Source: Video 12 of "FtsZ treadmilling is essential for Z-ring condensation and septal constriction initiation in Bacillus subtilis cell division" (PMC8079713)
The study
The authors film division proteins in live Bacillus subtilis and use drugs and mutants to ask what treadmilling of FtsZ, the tubulin-like protein that forms the Z-ring, does at each stage of division.

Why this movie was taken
It is one of a set (Videos 10-13) in which rings at different stages are followed before and during treatment with excess PC190723 (PC19, 10 µM), an FtsZ inhibitor known to stop treadmilling. Cells (strain SH130) express FtsZ-GFP from the native locus, shown in grey; brighter means more FtsZ. They lie flat in a microfluidic chamber with constant flow, most likely in rich medium at 37 °C. Single panel; one frame per minute; clock in h:min from -00:10 to 00:55, with zero probably the arrival of the drug. A "+PC19" label marks treatment. A blue circle marks one Z-ring; its assigned stage is not stated in the material available. Scale bar 5 µm.

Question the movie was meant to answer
What happens to the circled Z-ring, in width, diameter and brightness, before and after PC19 arrives?

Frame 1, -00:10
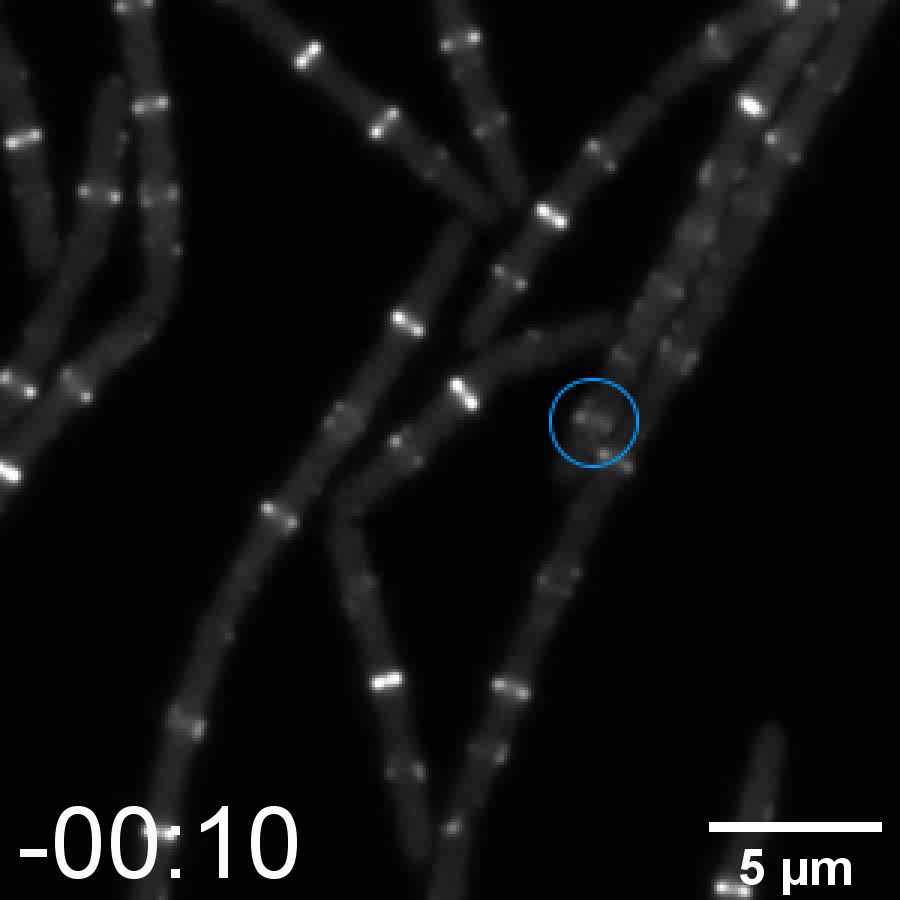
These Bacillus subtilis cells, growing in chains, are dividing out of step, so Z-rings of many stages sit side by side before the drug arrives. FtsZ binds GTP and assembles into short filaments that FtsA and other anchors tether to the membrane. They treadmill around the circumference, adding subunits at one end and losing them at the other. In earlier work, treadmilling and FtsZ-binding proteins condense a loose band of filaments into a tight ring, which recruits the septal wall-synthesis machinery; wall synthesis then drives constriction. Imaging once a minute cannot resolve treadmilling itself, only its consequences for ring shape.

FtsZ-GFP shows a dim cytoplasmic pool plus rings seen side-on, mostly as paired spots where the ring curves through the cell edges. Some rings are faint, broad or patchy, probably young and uncondensed; others are sharp, intense bands, and a few have their spots drawn close together, suggesting constriction. The circled ring, near the end of a chain beside a neighbouring cell with its own ring, is weak and loosely spread across the full cell width, so I would guess it is nascent. PC19, which stabilises FtsZ filaments and blocks treadmilling, will test whether such a ring can still condense and constrict.

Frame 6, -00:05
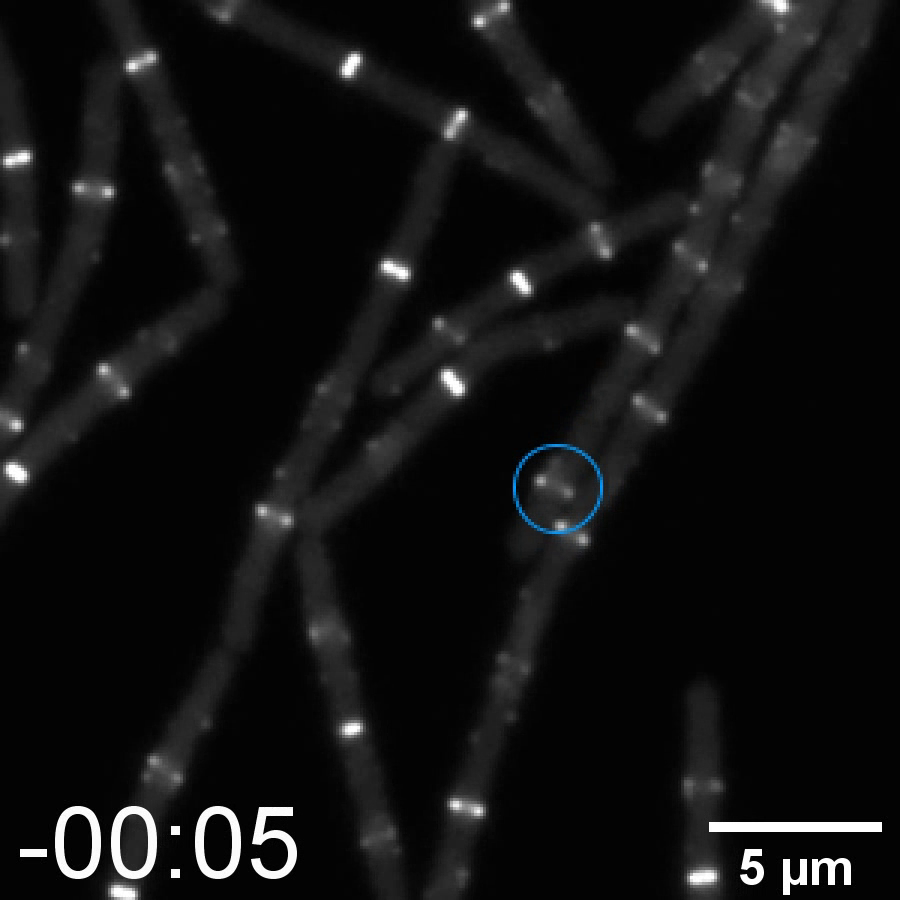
Before any drug arrives, FtsZ filaments in several young rings are drawing together, so the normal condensation rate can be read here. In the two filaments lying side by side beyond the circled cell, two patchy zones of FtsZ-GFP tighten within about three to five minutes into narrow, brighter bands across the full cell width. Treadmilling filaments, bundled by FtsZ-binding proteins, probably align and pack together in this way. The circled ring lags: its FtsZ shifts between broader and narrower arrangements from minute to minute. It now looks like a more distinct, thin band, still weak and unconstricted, so condensation is tentative. That fits the earlier guess that it is nascent.

Older rings are a stage ahead. In the cell with the brightest midcell ring, the paired spots merge into a short bar, suggesting active constriction with septal wall synthesis. Nearby, two already-divided cells in a chain come apart at their poles, probably aided by flow or growth.

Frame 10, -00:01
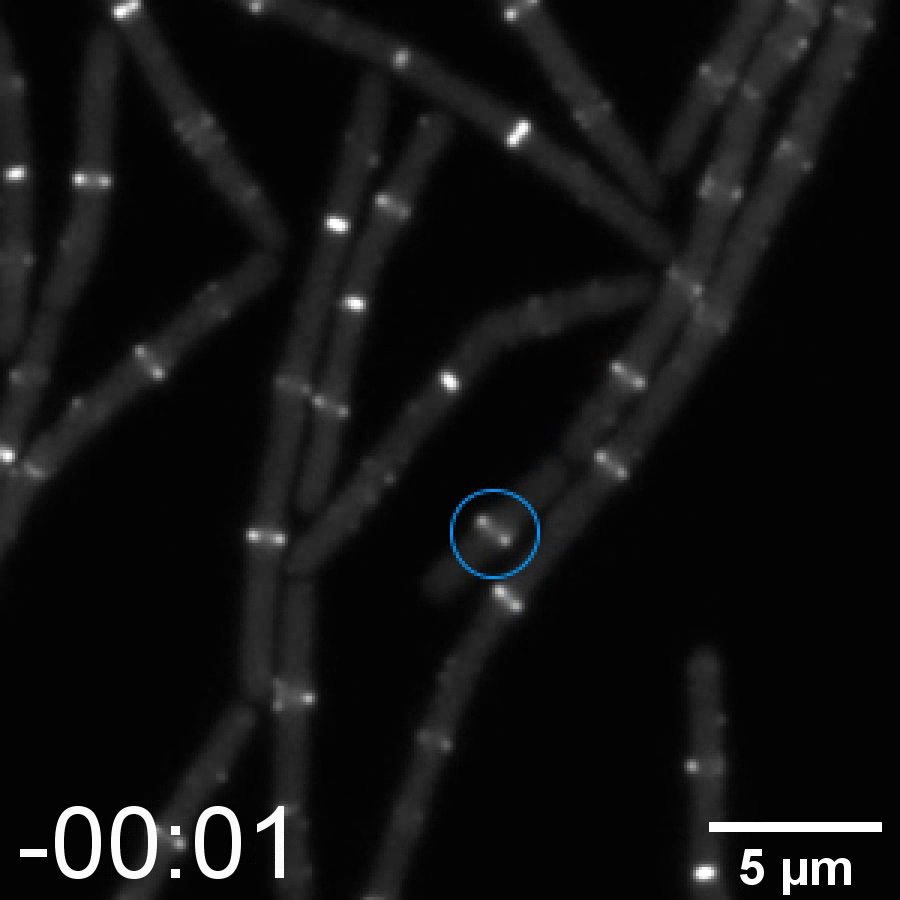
The circled ring's FtsZ has now settled into a condensed band. From about -00:04 it stays thin, with two distinct edge spots that remain as far apart as before, so it is narrow but not visibly constricting. This weakens the earlier reading of a lagging, nascent ring: PC19 will probably meet one that has just condensed.

Elsewhere, untreated cells run through the rest of the cycle. In the filament below the circled cell, scattered FtsZ patches draw into a single narrow band within about three minutes. Several of the brightest rings shorten across the cell, as expected when septal wall grows inward. Two go further: in the lower chain and the uppermost one, the bar shrinks to a spot and then dims, almost vanishing in the lower chain. FtsZ is probably leaving a nearly closed septum and returning to the cytoplasmic pool, available for new rings. This gives the drug-free baseline: condensation and final ring loss each take only minutes.

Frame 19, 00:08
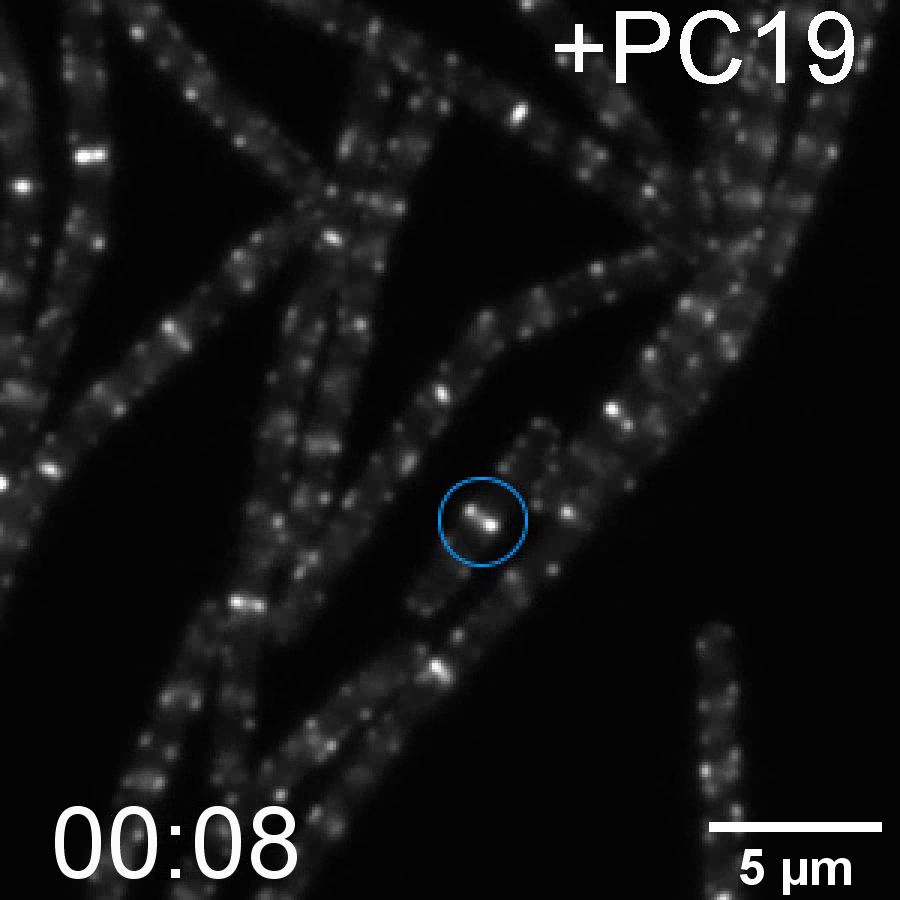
PC19 has driven FtsZ out of its soluble pool and into small assemblies throughout these cells. The even cytoplasmic FtsZ-GFP haze still present at 00:00 is grainy with foci by 00:01, even near cell ends. In other work the drug arrests treadmilling within seconds (PMC10994842), and it is known to stabilise filaments, so dispersed FtsZ probably polymerises wherever it is and cannot be gathered at midcell. Late septa that had been losing FtsZ briefly brighten again at 00:01, one of them as an oblique streak, as if the drug first reverses their disassembly.

Ring stage does not decide everything. Of two condensed, full-width rings in the filaments beside the circled cell, one stays a thin band, but the nearer one dwindles to a single focus by about 00:08. The far-left ring brightens and shortens, and the already constricting ring in the uppermost chain shrinks toward a spot.

The circled ring survives too: it stays thin and gains roughly 40% more FtsZ signal, while its edge spots draw slightly closer, from about 0.70 to 0.64 µm. That shift is near the resolution limit but progressive, suggesting that constriction has begun despite the drug, probably with septal synthesis already engaged.

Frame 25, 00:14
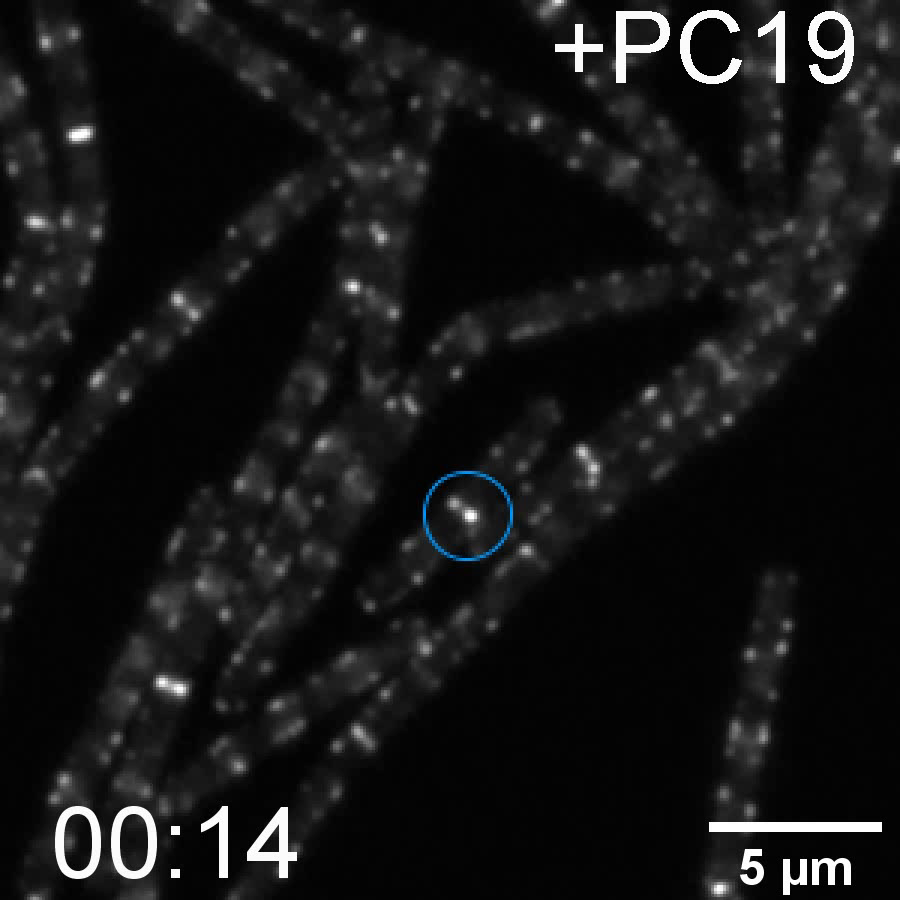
Constriction continues in some cells that already had a condensed ring when PC19 arrived. In the circled cell, the FtsZ band stays thin and its edge spots draw together from about 0.64 to 0.57 µm. That step is small, but it extends the earlier narrowing. The far-left ring shortens more clearly, its bar going from about 0.85 to 0.65 µm, while the lower-left ring narrows only slightly and the upper-chain ring still spans most of its cell. Septal wall synthesis, already recruited, probably keeps pushing the membrane inward without FtsZ treadmilling, though wall synthesis is not imaged here.

Late rings also still disassemble: the compact spot in the uppermost chain dims from about 00:12, probably as its septum closes, so stabilised FtsZ can still leave.

Elsewhere FtsZ remains in scattered foci and short streaks, with no clear new ring condensing, whereas before the drug this took only minutes. The circled cell meanwhile lengthens by roughly a fifth, so PC19 is blocking ring assembly without stopping growth.

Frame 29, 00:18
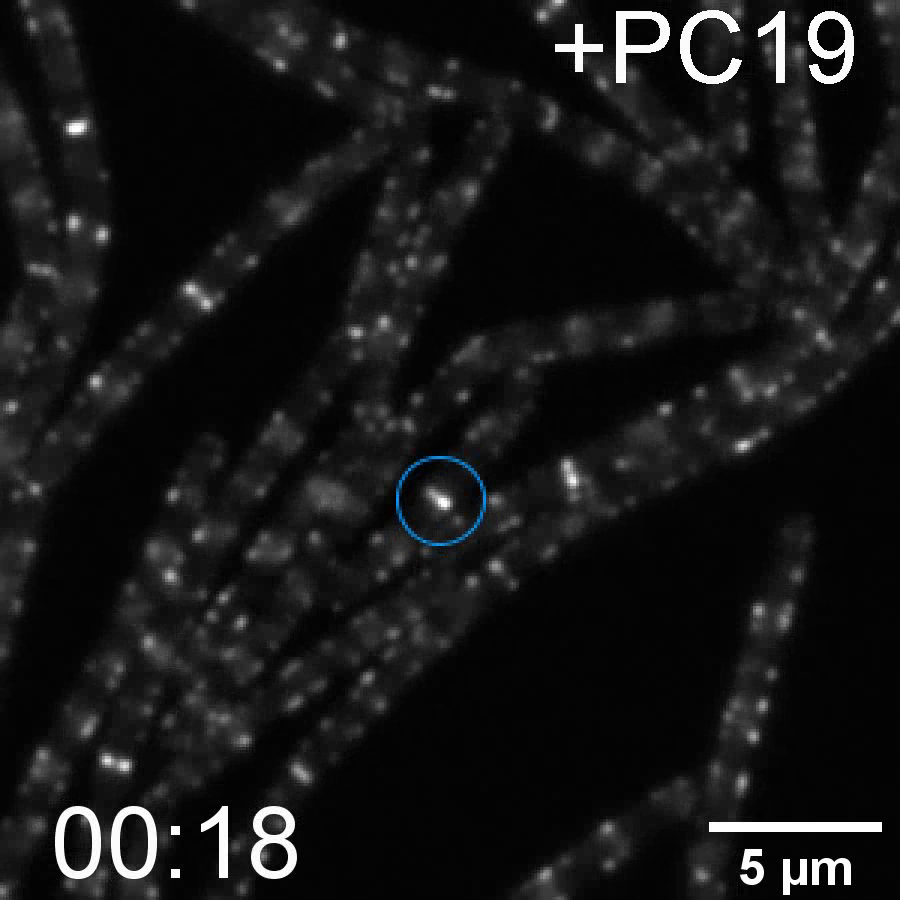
The circled cell keeps constricting about a quarter of an hour into PC19. Its two FtsZ edge spots, still separate at 00:16 and about 0.55 µm apart, blend from 00:17 into one short, bright bar by 00:18. The bar is about 0.6 µm long, too small to resolve the ring's two sides, and it stays thin. The bright core need not mean that FtsZ is being recruited: the ring's total signal hardly changes, so the same filaments on a shorter circumference look more concentrated. This strengthens the view that the septal machinery was already engaged and, once started, does not need treadmilling to keep closing the septum.

Other rings differ in pace. In the filament beside the circled cell, the surviving condensed ring, kinked at 00:14, becomes a straighter and shorter bar, from about 0.9 to 0.75 µm. It had condensed before the drug, so this is probably constriction, with some change in viewing angle, rather than new assembly. The far-left ring becomes a little more compact, while the paired spots in the lower-left chain stay about as far apart. Most FtsZ elsewhere remains in scattered foci and patches.

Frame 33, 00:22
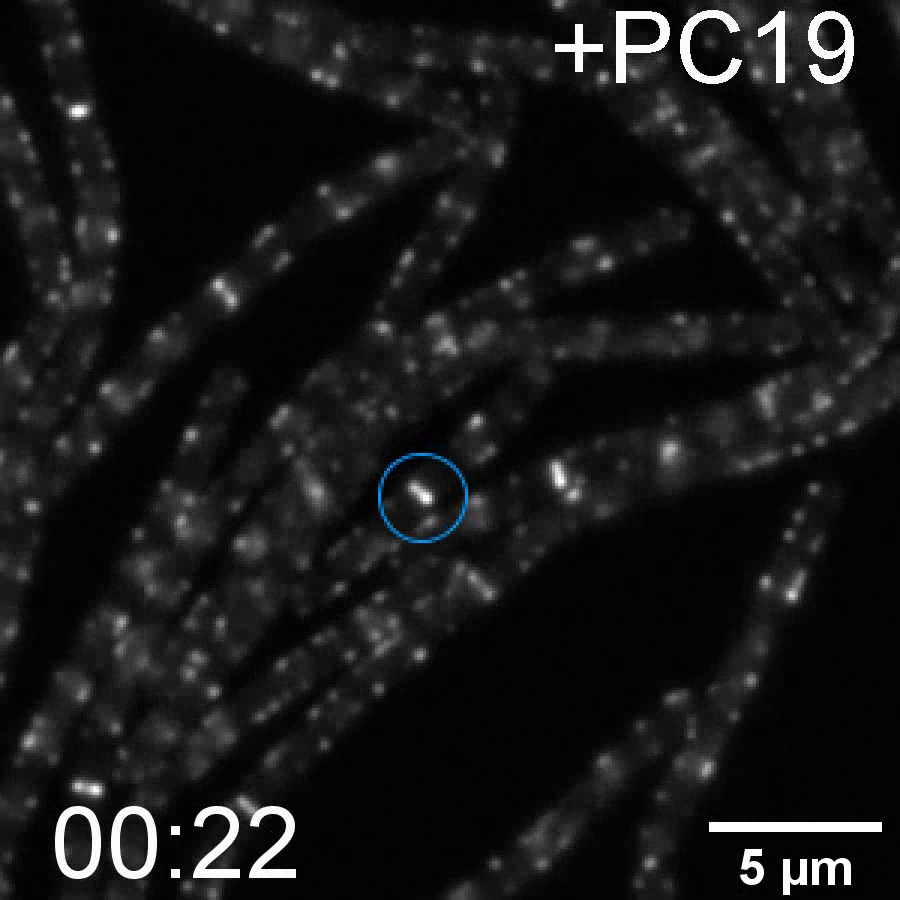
The circled ring holds its FtsZ in a thin, short, bright bar, with no shortening beyond frame-to-frame variation. Final closure may be continuing too finely to resolve. FtsZ has not left, so the septum is probably still open, or the stabilised filaments are slow to disassemble after closing. The other compact rings, including those in the chains to the left, also keep roughly the same spacing between their edge spots. These condensed rings therefore remain intact under PC19, but this interval adds no clear evidence of constriction.

The ring in the filament beside the circled cell also stays a short bright bar, but gains a dimmer side focus that makes it look hooked. Foci are probably sticking to or lying over the ring, rather than the ring itself coming apart. In the filament below, foci line up as an oblique streak from about 00:20. They lie about where a condensed ring stood when the drug arrived and then collapsed, so the remnant can still bundle locally, but it remains dim and does not return to a tight, straight ring. Scattered foci still dominate elsewhere, consistent with filaments that cannot redistribute without treadmilling.

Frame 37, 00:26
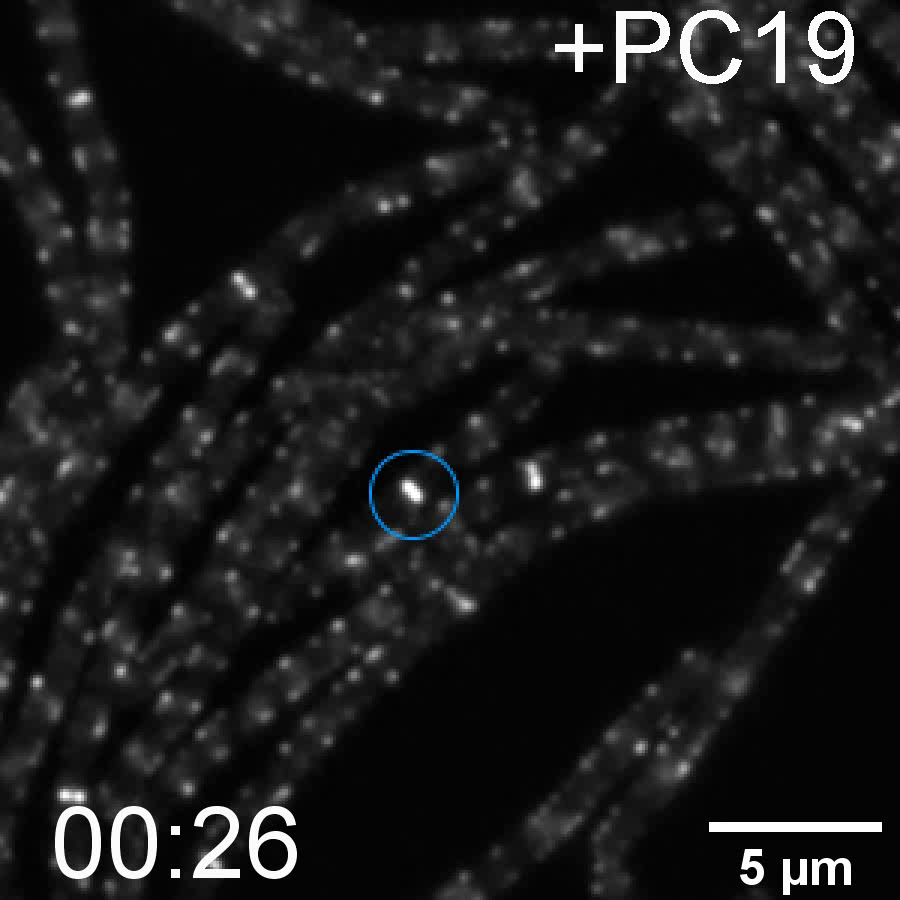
Under PC19, FtsZ can still rearrange locally, and neighbouring assemblies in one filament take opposite courses. In the filament beside the circled cell, a compact FtsZ patch breaks into several foci from about 00:24. Farther along, an irregular patch straightens into a thin band across the cell and keeps that shape through 00:26. Stabilised filaments can therefore sometimes align, probably by lateral bundling, which qualifies the earlier impression that drug-treated FtsZ cannot form bands. This band stays dim, though, and nothing shows that it recruits septal machinery or constricts. The ring nearest the circled cell loses its side focus and becomes a cleaner bar.

The circled ring remains a thin, bright bar, perhaps marginally more compact, so final closure is slow or unresolved and its FtsZ has not dispersed. The far-left ring, already a near-spot, holds about the same total FtsZ signal. In the filament below, the oblique streak contracts to a short piece near the cell edge without becoming a ring.

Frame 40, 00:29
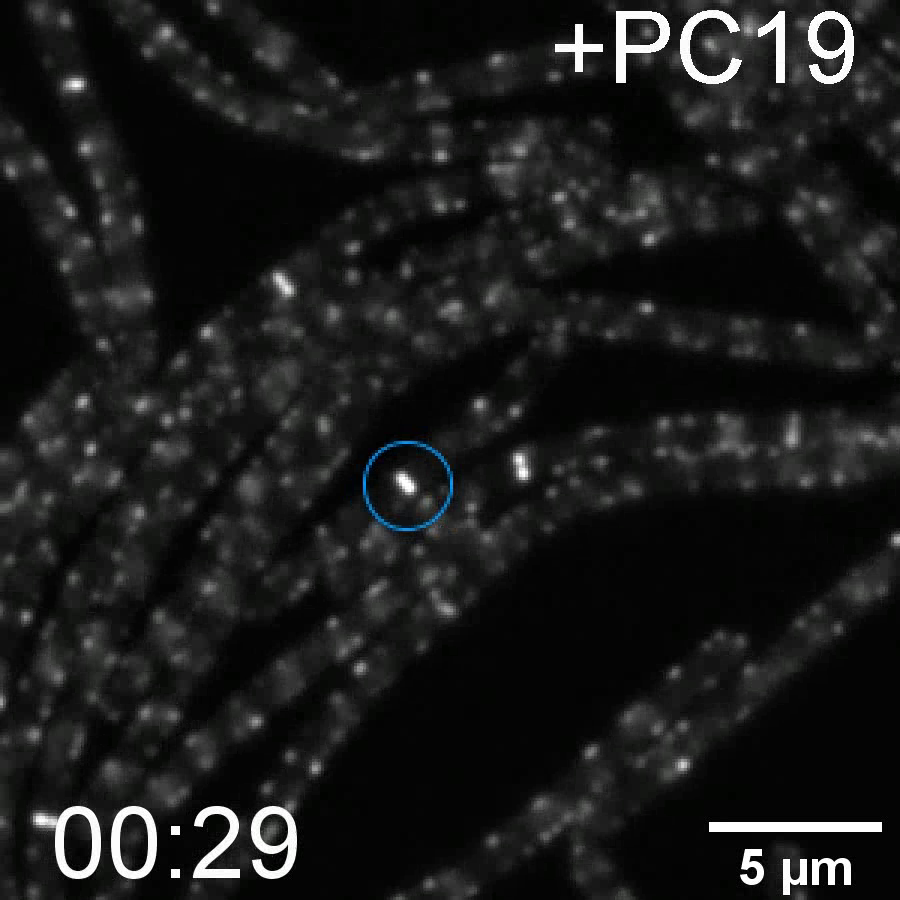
The circled ring keeps its FtsZ in the same thin, bright, short bar, about as long at 00:29 as at 00:26. Either the last stage of closure is too small to resolve, or stabilised filaments are lingering at a finished septum. In the upper chain to its left, the ring's two edge spots blend by 00:29 into a slightly shorter single bar. That change is near the resolution limit, but it fits slow constriction continuing under PC19.

Less organised assemblies still fail to mature. The dim band farther along the filament beside the circled cell persists without brightening, so local alignment can be stable but has not become a bright, condensed ring. In the filament below, the short streak near the cell edge looks bar-like through 00:28, then fades and shortens.

The chains meanwhile swing together and close the gaps between them, probably through continued growth and flow. Where they overlap, denser foci need not mean more FtsZ assembly.

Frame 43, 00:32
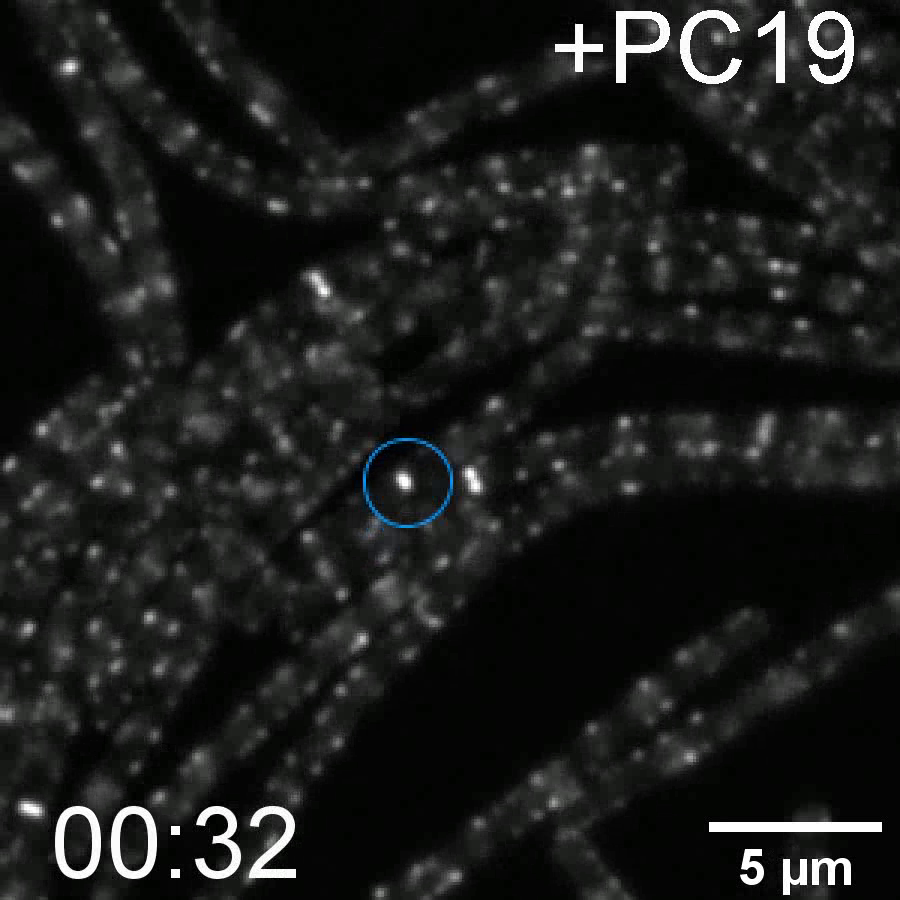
The circled cell resumes visible constriction half an hour into PC19. Its FtsZ bar shortens stepwise from 00:30, from about 0.64 to 0.46 µm, and by 00:32 is a compact, still bright spot, close to the smallest size this microscope can resolve. The earlier plateau was therefore probably slow closure, rather than stabilised filaments lingering at a finished septum. The spot's total FtsZ signal also falls by roughly a quarter, so FtsZ may have begun to leave as the circumference shrinks, but it has not dispersed and the septum may still be slightly open.

The far-left ring, which narrowed earlier, is also a compact spot and likewise stays bright. Two rings have thus reached the last resolvable stage of constriction without treadmilling, and both keep FtsZ there.

Rings elsewhere lag. In the neighbouring filament, two lobes blend into one bar of similar length. The upper-chain ring again shows two lobes and is hardly shorter than at 00:29, so any constriction there is slow. The dim band farther along persists without condensing.

